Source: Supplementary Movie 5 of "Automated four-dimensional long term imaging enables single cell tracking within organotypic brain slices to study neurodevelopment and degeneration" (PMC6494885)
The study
The authors build an automated spinning disc confocal microscope and 3D printed culture inserts that return to the same cells in living brain slices for weeks, and apply them to rodent and primary human tissue.

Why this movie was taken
It follows one outer radial glial (oRG) cell, a neural stem cell type identified by its shape, in a cultured slice of developing human cortex (second trimester; probably the gestational week 22 slice of the matching figure). Cells are labelled by an adenovirus expressing EGFP, which fills infected cells; new cells can become labelled during imaging. The colours mark viewing directions, apparently of the same EGFP signal, not different markers: magenta, top left, X-Y view from a single confocal slice; red, bottom left, X-Z view; green, right, Y-Z view, the last two from 3D reconstructions. One frame every 24 h; printed clock 0 to 408 h. Axis numbers (40 and 30) are in µm.

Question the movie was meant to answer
What happens to the shape and position of an oRG cell, and to the labelled cells around it, over days to weeks?

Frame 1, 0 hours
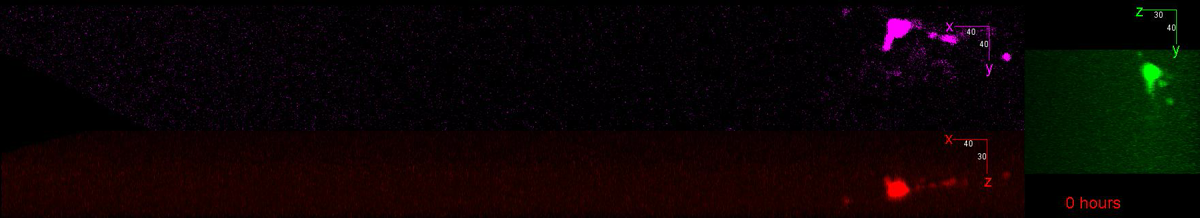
Outer radial glia are neural stem cells of the developing human cortex. They sit mainly in the outer subventricular zone, away from the ventricle, and typically carry a long basal process toward the pia without a ventricular contact. In other human slice work, the soma jumps rapidly along this process just before division (mitotic somal translocation), and the daughters add neurons and, later in the second trimester, glia. The basal fibre also serves as a track for migrating neurons. Here adenoviral EGFP fills the cytoplasm of infected cells, so it reports shape and position but not identity, and uninfected neighbours stay invisible. The movie asks whether one such cell keeps its shape and place over 17 days; daily sampling will miss the hours-long translocation and mitosis themselves.

At the start, essentially one cell is strongly labelled. Its compact soma lies within the slice's depth, with a short, thick extension on one side and a thinner, discontinuous process on another. The gaps in that process also appear in the depth view, so they are probably real thin stretches between swellings rather than places where it leaves one optical plane, although the thin parts may simply be too dim to show. Beside the soma lies a diffuse patch of faint signal, clearly above the rest of the field, which could be faintly infected neighbours or autofluorescent tissue. The remaining tissue shows only background, so it is unlabelled rather than empty. Neither pia nor ventricle is marked, so the process cannot yet be called basal.

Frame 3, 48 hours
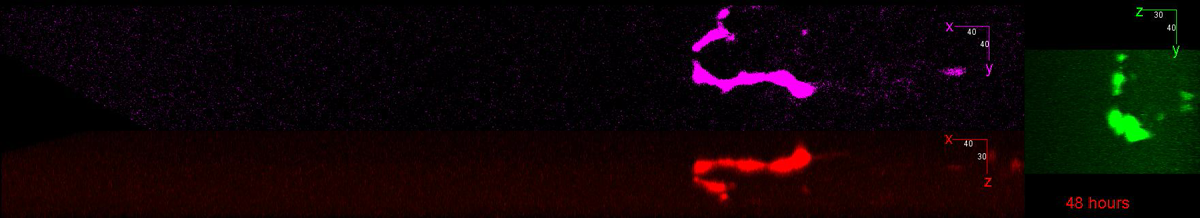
A second EGFP-filled cell has most probably appeared beside the first within a day, and by 48 h one of them is remodelled into long processes. At 24 h the compact starting soma is still recognisable at its own depth, about 30 µm further on relative to a reference spot. The new elongated profile lies about 40 µm to its side and at another depth, where only faint diffuse signal lay at 0 h. Rising EGFP in a neighbour is the simplest reading, and many cells become labelled between 0 and 24 h in a companion human-slice movie; division between visits is possible, but no mitosis was caught.

By 48 h a thick, varicose process about 150 µm long, with a swollen rear end that may be the soma, lies at the second profile's depth, so the long cell is probably not the starting one. The thinner bent piece beside it may be the starting cell, or one cell may have folded back: the two pieces end level and meet in the depth view. Both lie some 100-130 µm further forward than a day earlier, while the spot and the tissue texture move only about 25 µm the same way. Misregistration therefore explains little of this; cell migration or local spreading of the slice is more likely. It cannot be called mitotic translocation.

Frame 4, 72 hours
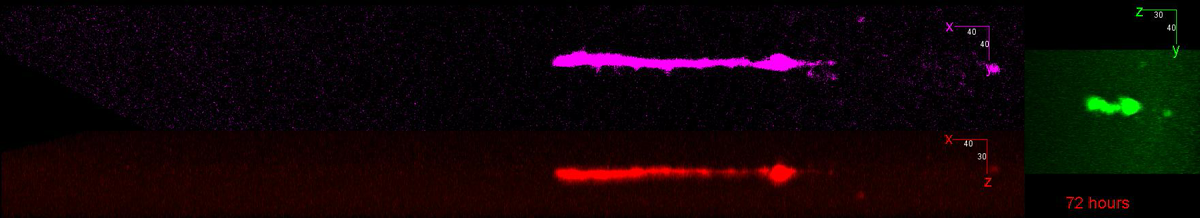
The labelled cell now has the simple, stretched form expected of a radial glial cell, and its body has moved forward with its process. A spindle-shaped swelling, probably the soma, carries one long, nearly straight process that runs about 280 µm, roughly twice the main process a day earlier. A fine, broken trailing process leaves the opposite side of the swelling, so the cell looks bipolar.

Reference spots have moved some 40-65 µm the opposite way since 48 h, so the swelling's small apparent shift hides an advance of roughly 75-100 µm through the tissue, and the blunt leading end has gone about 200 µm or more. This is soma displacement within a day, by migration or by translocation along the process, if the rear swelling at 48 h was already the soma. No rounding or second body is seen, so nothing links it to mitosis.

The separate bent piece seen at 48 h is gone. It may have been a fold of this cell that has straightened, which would also supply part of the new length, or the other cell may have dimmed or left the narrow volume shown. The rest is probably cytoskeleton-driven growth. With pia unmarked, the process is only presumably basal.

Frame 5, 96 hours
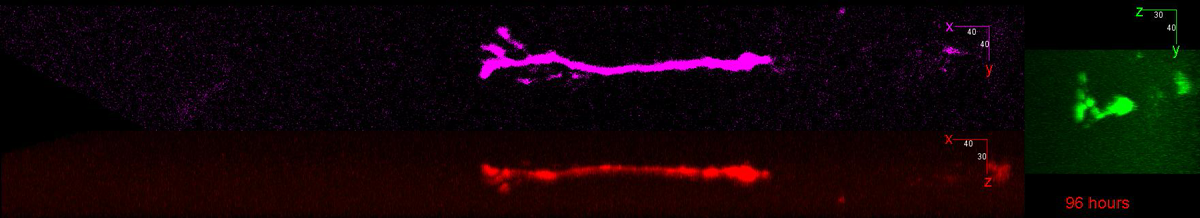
The labelled cell is extending and branching its leading end while its body stays almost in place. The main process now spans about 320 µm, and its far end lies roughly 80 µm further out. A separate small spot shifts about 20 µm the same way, so slice drift explains part of this, leaving perhaps 60 µm of advance in a day, a plausible rate for growth driven by actin and microtubules. The swelling's own shift of about 35 µm is only some 15 µm more than that drift, so the soma has slowed sharply after its displacement at 72 h.

The blunt tip has become a fork with short side branches, and broken pieces run beside the shaft. These are probably exploratory branches whose thinnest parts are too dim to show, though a second labelled cell could contribute. The background continues beyond the nearly level fork arms, so they probably end there rather than at an image edge. The fine trailing process is nearly lost. Its absence from the depth view as well makes retraction or dimming likelier than a simple focus change. Faint EGFP beyond that side may mark another cell beginning to express.

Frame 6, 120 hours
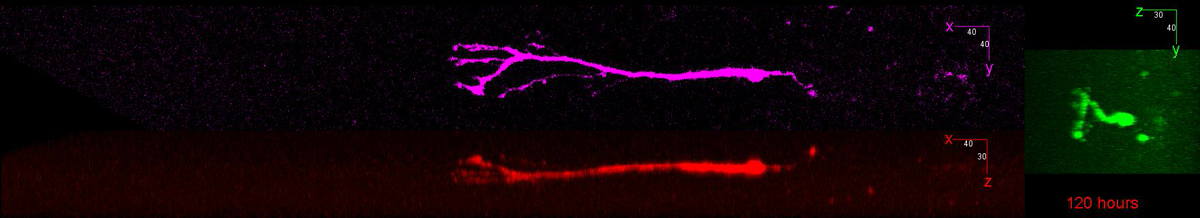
The labelled cell creeps forward while its leading end becomes a branched spray. Its soma looks nearly still, but the reference spot and tissue texture have shifted about 30 µm backward, so the soma has really advanced about 25 µm. The short fork is now at least four longer arms that reach about 65 µm further out through the tissue. The soma's slow pace argues against an actively migrating neuron, which would often travel further in a day, and shows no rapid translocation. Actin-driven branching stabilised by microtubules is the likely mechanism, perhaps as the process samples the surrounding matrix and cells.

A thin side process now runs nearly continuously between the branched end and the shaft, supporting the idea that the broken pieces at 96 h were branches of this cell. Because drift runs against the direction of growth, it hides some of the extension rather than creating it.

The opposite process is visible again, running about 60 µm to a small swelling at another depth. Neither view showed it at 96 h, so it has probably regrown or refilled with EGFP, though a dim process could have been missed. The faint EGFP beyond it has not brightened, weakening the case for a newly expressing cell.

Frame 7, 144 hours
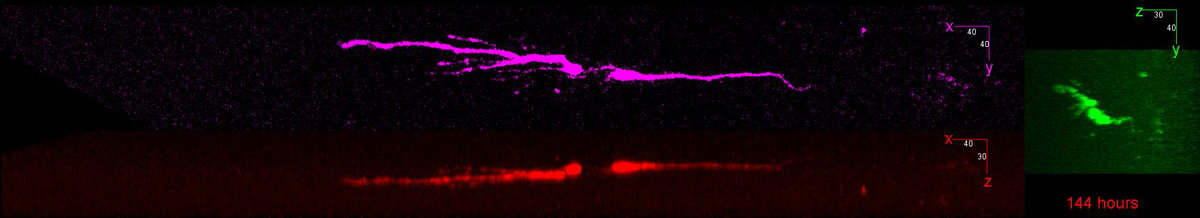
The labelled progenitor has apparently shifted its body along its own process and divided, the first strong evidence for division. The place the soma occupied at 120 h now holds only thin process. Two EGFP-filled bodies lie roughly 140-200 µm away toward the branched end, their blunt ends facing across a gap of about 30 µm that also appears in the depth view. One carries the branched process, the other the long thin one. The thin process still ends near its earlier place and a separate spot barely moves, so slice drift cannot explain this.

In other human slices, most process-bearing progenitors of this type translocate before dividing, and two-processed ones do so into their thicker process (PMC11098750). The direction here, into the thick leading process, fits that pattern, although the distance is long for one jump and slower migration may contribute. Breakage or a newly labelled neighbour is possible, since mitosis was not caught. The slow creep of 96-120 h has therefore given way to a large displacement.

One leading arm has also advanced about 120 µm, while shorter branches remain behind it.

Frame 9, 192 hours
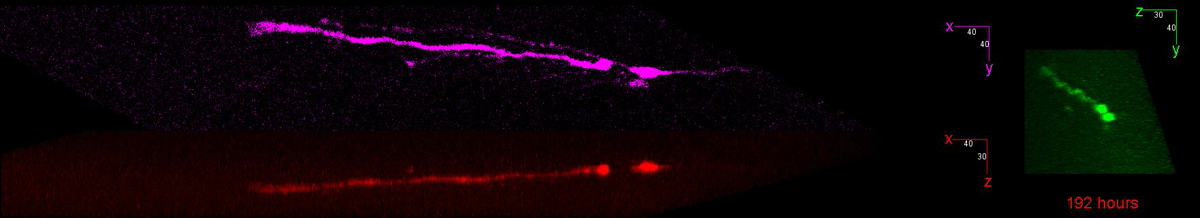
The two labelled bodies persist as a stable pair, each keeping its own process, for two days after the presumed division. This weakens breakage as an explanation, since an anucleate fragment would probably have beaded or faded, though a newly labelled neighbour remains possible. The gap between them is about 30 µm at 168 h and about 20 µm at 192 h, so neither is migrating away from the other.

The cell bearing the long leading process extends it by about 100 µm in the first day, while its soma barely moves and ends as a swollen, growth-cone-like tip. By 192 h the tip has scarcely advanced further, and most side branches are gone, leaving a simpler shaft. This probably reflects microtubule stabilisation of one branch and retraction of the others.

The other cell puts out short processes from its blunt end, and a fine strand runs beside its partner's shaft, perhaps using it as a track. A dim EGFP patch has appeared beside this cell at 192 h and may be another cell beginning to express. Its opposite thin process now fades near a shifted image edge, so retraction cannot be claimed. The reference spot is outside the image at 192 h, so the somata's small displacement that day cannot be separated from drift.

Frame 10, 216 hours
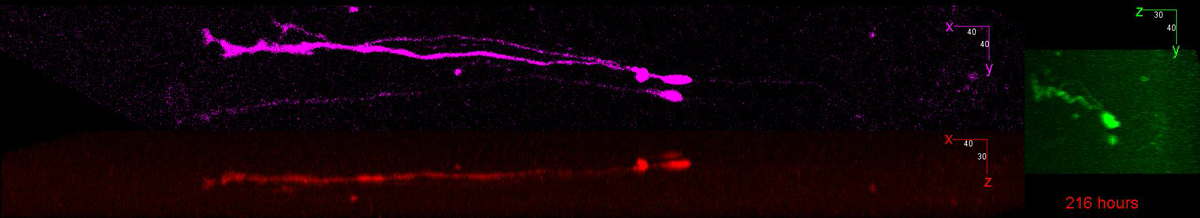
The labelled group has grown from two bodies to three, most probably because a neighbour has become visibly EGFP-positive. The third soma sits beside the existing pair and already has its own faint, broken process running roughly 600 µm parallel to the main shaft. Growing that in a day is implausible, so the process was probably there but unlabelled. Faint EGFP lay beside the pair at 192 h, which fits rising expression. Division of the second cell, with one daughter inheriting an unseen fibre, remains possible. Late labelling here also makes the division inferred at 144 h less secure.

The original long-process cell now ends in a fork with side branches, about 70 µm further out through the tissue than at 168 h; some of this may be tip that was too dim to see at 192 h. The fine strand along its shaft is now more continuous, as if another cell's process uses it as a track. The thin opposite process has reappeared, so it was not lost. The pair has moved the other way: against a reference spot that shifts only about 10 µm between 168 and 216 h, the original soma has fallen back about 60 µm and its partner about 35 µm, and they now almost touch. Drift does not explain this. Backward somal movement or tissue being pulled that way would both lengthen the shaft.

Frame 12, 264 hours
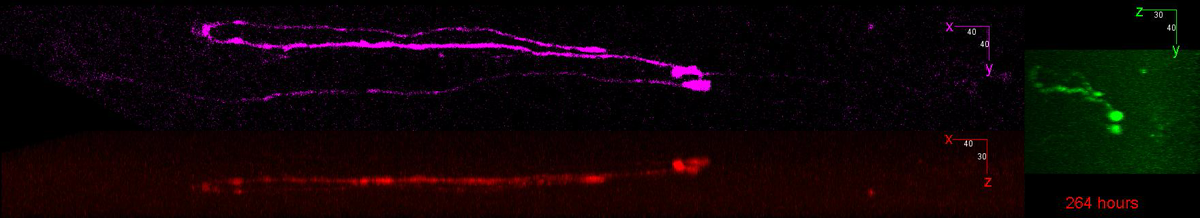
One labelled body has probably left the group and moved along the original cell's process, and it has already stopped. By 240 h the spindle-shaped soma behind the original long-process cell is gone, and two elongated swellings lie ahead of that cell, the leading one about 90 µm nearer the branched end than that soma was. By 264 h one tapered body remains at the leading swelling's place, with a long leading process and no visible trailing one. The somata left behind shift the opposite way by about 15 µm a day, continuing the group's retreat, so drift cannot explain the separation.

The two swellings at 240 h may be a soma and the dilation ahead of it seen in other migrating neurons, where microtubules and actomyosin then pull the nucleus forward. However, the depth view at 264 h separates three bodies in the group, making four in all against three at 216 h. The thin opposite process, previously assigned to the second cell, still leaves that group. A division of the second cell, with one daughter moving ahead and one staying, is therefore about as likely, as is another late-labelled cell.

The fine strand now runs separately, about 20 µm from the shaft, before meeting it again at the far end, supporting its being another cell's leading process. The original cell's tip scarcely advances and its fork simplifies. The third cell's process becomes more continuous without its soma migrating forward, favouring rising EGFP over rapid growth.

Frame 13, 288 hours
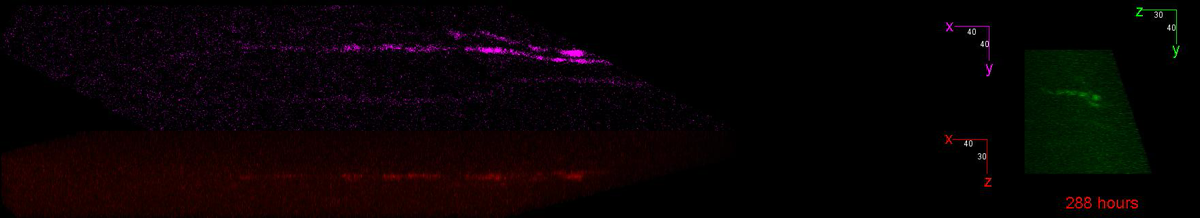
The labelled processes keep their layout, but their EGFP signal falls sharply and becomes patchy, so this visit shows persistence under poor visibility rather than clear growth or death. The original cell's shaft still follows nearly the same path at a similar depth, now as dim segments between brighter swellings, and the third cell's process survives as faint traces. The somata left behind lie beyond the displaced image edge, so their absence says nothing about survival.

The presumed migrating body is still recognisable, with its leading process diverging from the shaft. It has not clearly advanced, so its pause after the move seen by 240 h has probably continued, though the reference spot is out of view.

The shaft's branched end is no longer detectable although its place remains in view. Retraction is possible, but all the processes dim together, favouring weaker signal capture. Beading could mark early degeneration, with cytoskeletal breakdown and EGFP pooling in swellings; recovered continuity at a later visit would argue against that.

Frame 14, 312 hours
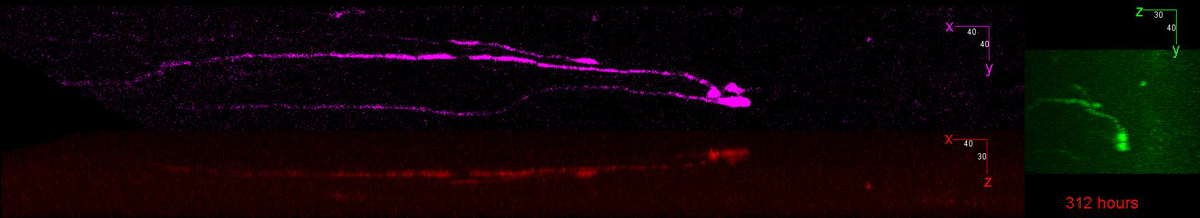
The labelled cells have survived with their processes intact. Both long fibres are again bright and nearly continuous, spanning roughly 700 µm or more, so poor signal capture, not degeneration, explains most of the beading at 288 h. Regrowing such lengths along the same paths in a day is implausible. The original cell's far end is now a faint, gently bent strand running toward the image edge, so its former fork has probably simplified further, though fine branches may be too dim to see.

The somata are back in view, and the three bodies resolved at 264 h are now clearly apart. One carries the original shaft, a larger one the parallel fibre, and a smaller one, about 20 µm away, the short thin process pointing the opposite way. Keeping that process makes the smaller body the second cell or its daughter, so the body further forward may be a sister rather than the second cell itself. The whole group has fallen back another 45 µm or so since 264 h relative to the reference spot, while the forward body lies within about 5 µm of its 264 h position. The somata thus share a slow retreat, perhaps through pull along their fibres or local tissue flow, and the forward body is still paused.

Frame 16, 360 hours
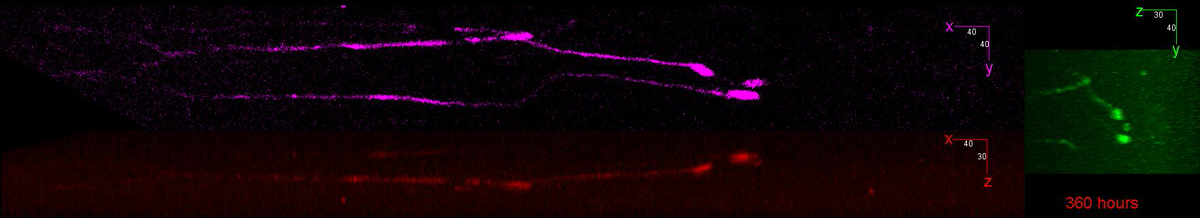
The group is loosening as individual cells move along the fibres. The presumed migrating body ends its pause: it advances about 70 µm toward the branched end by 336 h, then only about 10 µm more by 360 h, while a nearby reference spot barely moves lengthwise. Its process still leads, close against the original shaft, and no trailing process is clear. This stop-and-go advance fits a young neuron using the fibre as a track, its nucleus probably pulled forward in bouts by microtubule motors and actomyosin. Its net pace is very low, however: fibre-guided rodent cortical neurons in culture averaged about 50 µm per hour (PMC2440755), so an intermittently moving progenitor is also possible.

The original long-process cell's soma also becomes a smooth spindle, reverses its earlier retreat by about 15 µm along its own process and shifts to another depth, widening its gap from the larger soma from about 25 to 55 µm. No division is visible, and the shift is too gradual to establish mitotic translocation. The larger cell stays anchored with its fibre intact.

The small third body thins and dims. A faint strand to the original soma at 336 h could be a trailing process or a sister-cell link. The original fibre's far end is forked at 360 h, so the simplification inferred at 312 h was probably incomplete or poor visibility.

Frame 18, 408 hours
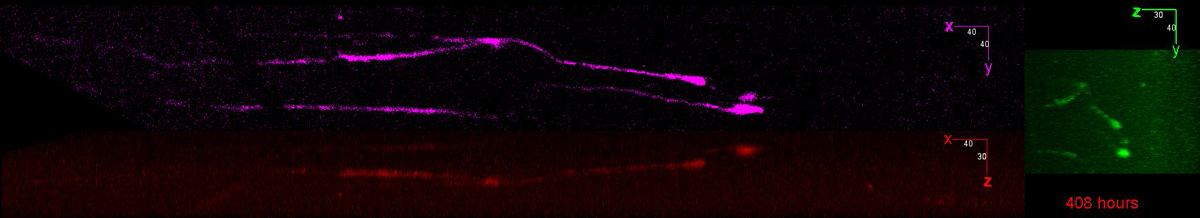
The cells finish with most somata anchored and one presumed neuron still creeping along the fibre. Its body advances about 30 µm in two roughly equal daily steps while nearby reference spots barely move, so drift explains little of this. By 408 h that body is thinner and dimmer, and the two fibres separate beyond it: its own faint leading process on one side and the original cell's brighter shaft on the other. A segment of that shaft about 140 µm ahead has become thick and bright where only a modest swelling stood at 360 h. It lies on the original fibre, not on the migrating cell's process, so cytoplasm from that body need not be involved. A varicosity of the fibre or a cell moving against it is possible, but its abrupt far edge and the gaps that cross both long fibres nearby suggest uneven detection contributes.

The original long-process cell shifts only about 10 µm and tapers smoothly into its process, so its earlier advance has nearly stopped. The larger neighbour stays put, and the bend in its fibre has faded below detection. The small third body persists with its short opposite process.

No new division is visible. Over 17 days, long radial processes therefore persist while somata move intermittently. Shape fits an oRG cell, but lineage and identity remain inferred without markers or a captured mitosis.

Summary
Outer radial glia are neural stem cells whose long fibres can also guide migrating neurons. EGFP here reports cell shape, not identity. One compact labelled cell is present at 0 h; a second profile appears beside it by 24 h, probably through rising EGFP. By 72-96 h a labelled cell, possibly the second one, carried a straight process about 280-320 µm long that ended in a fork. After allowance for drift, its body advanced roughly 75-100 µm from 48 to 72 h, then only about 15-25 µm a day while the end branched further to 120 h. By 144 h the soma's earlier place held only thin process, and two bodies faced each other 140-200 µm further along, which suggests translocation and division. The pair persisted to 192 h while one leading branch lengthened and side branches disappeared. A third cell with a parallel fibre of about 600 µm appeared at 216 h, probably through rising EGFP. By 240 h one body had moved about 90 µm along the original shaft; it then paused to 312 h and advanced in bouts to 408 h. The other somata slowly fell back, away from the fibre tips, between 168 and 312 h. Patchy signal at 288 h was mostly poor visibility, because both fibres were nearly continuous again at 312 h.

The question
The movie answers this partly. It shows clearly that a cell with oRG-like shape and a long process is present from 72-96 h, and that long fibres persist for days (192, 312, 408 h). It does not show securely that this is the compact cell of 0 h. Position changes in episodes and in both directions: the soma advances by 72 h, creeps at 96-120 h, is far displaced by 144 h, retreats with its neighbours by 312 h and edges forward again by 360 h. The labelled group grows from one cell to four (24, 144, 216, 264 h), but daily frames cannot separate division from late EGFP expression or track every soma securely. Mitosis, lineage, oRG identity and basal direction remain unproven. Drift of up to about 65 µm between visits, sometimes against the direction of growth, limits position measurements, especially before 144 h and at 192 and 288 h.

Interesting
First, a body follows the original shaft in stop-and-go steps (about 90 µm by 240 h, a pause to 312 h, about 70 µm by 336 h, then about 10 µm by 360 h). It could be a neuron using a sibling's or neighbour's fibre as a track, though its net pace is far below that of fibre-guided neurons in culture (PMC2440755). Confidence is moderate for the movement, low for identity. Sparse multicolour labelling, imaging every 20-30 minutes and later doublecortin and HOPX staining would test this.

Second, the leading end branches widely (96-120 h), then one branch extends as others vanish (144-192 h). This could be exploration followed by microtubule stabilisation of one branch. Confidence is moderate for the shape change, low for the mechanism. Actin and EB3 reporters with low-dose nocodazole would test it.

Third, the facing pair stays about 20-30 µm apart from 144 to 192 h with processes pointing in opposite directions, perhaps as daughters that inherited different processes. Confidence is low to moderate, since a neighbour could have begun expressing. A nuclear reporter imaged every 10-15 minutes, with clonal barcodes, would settle it. Such barcodes matter because, in human tissue, inheriting the basal process does not predict which daughter stays a progenitor (PMC11098750).

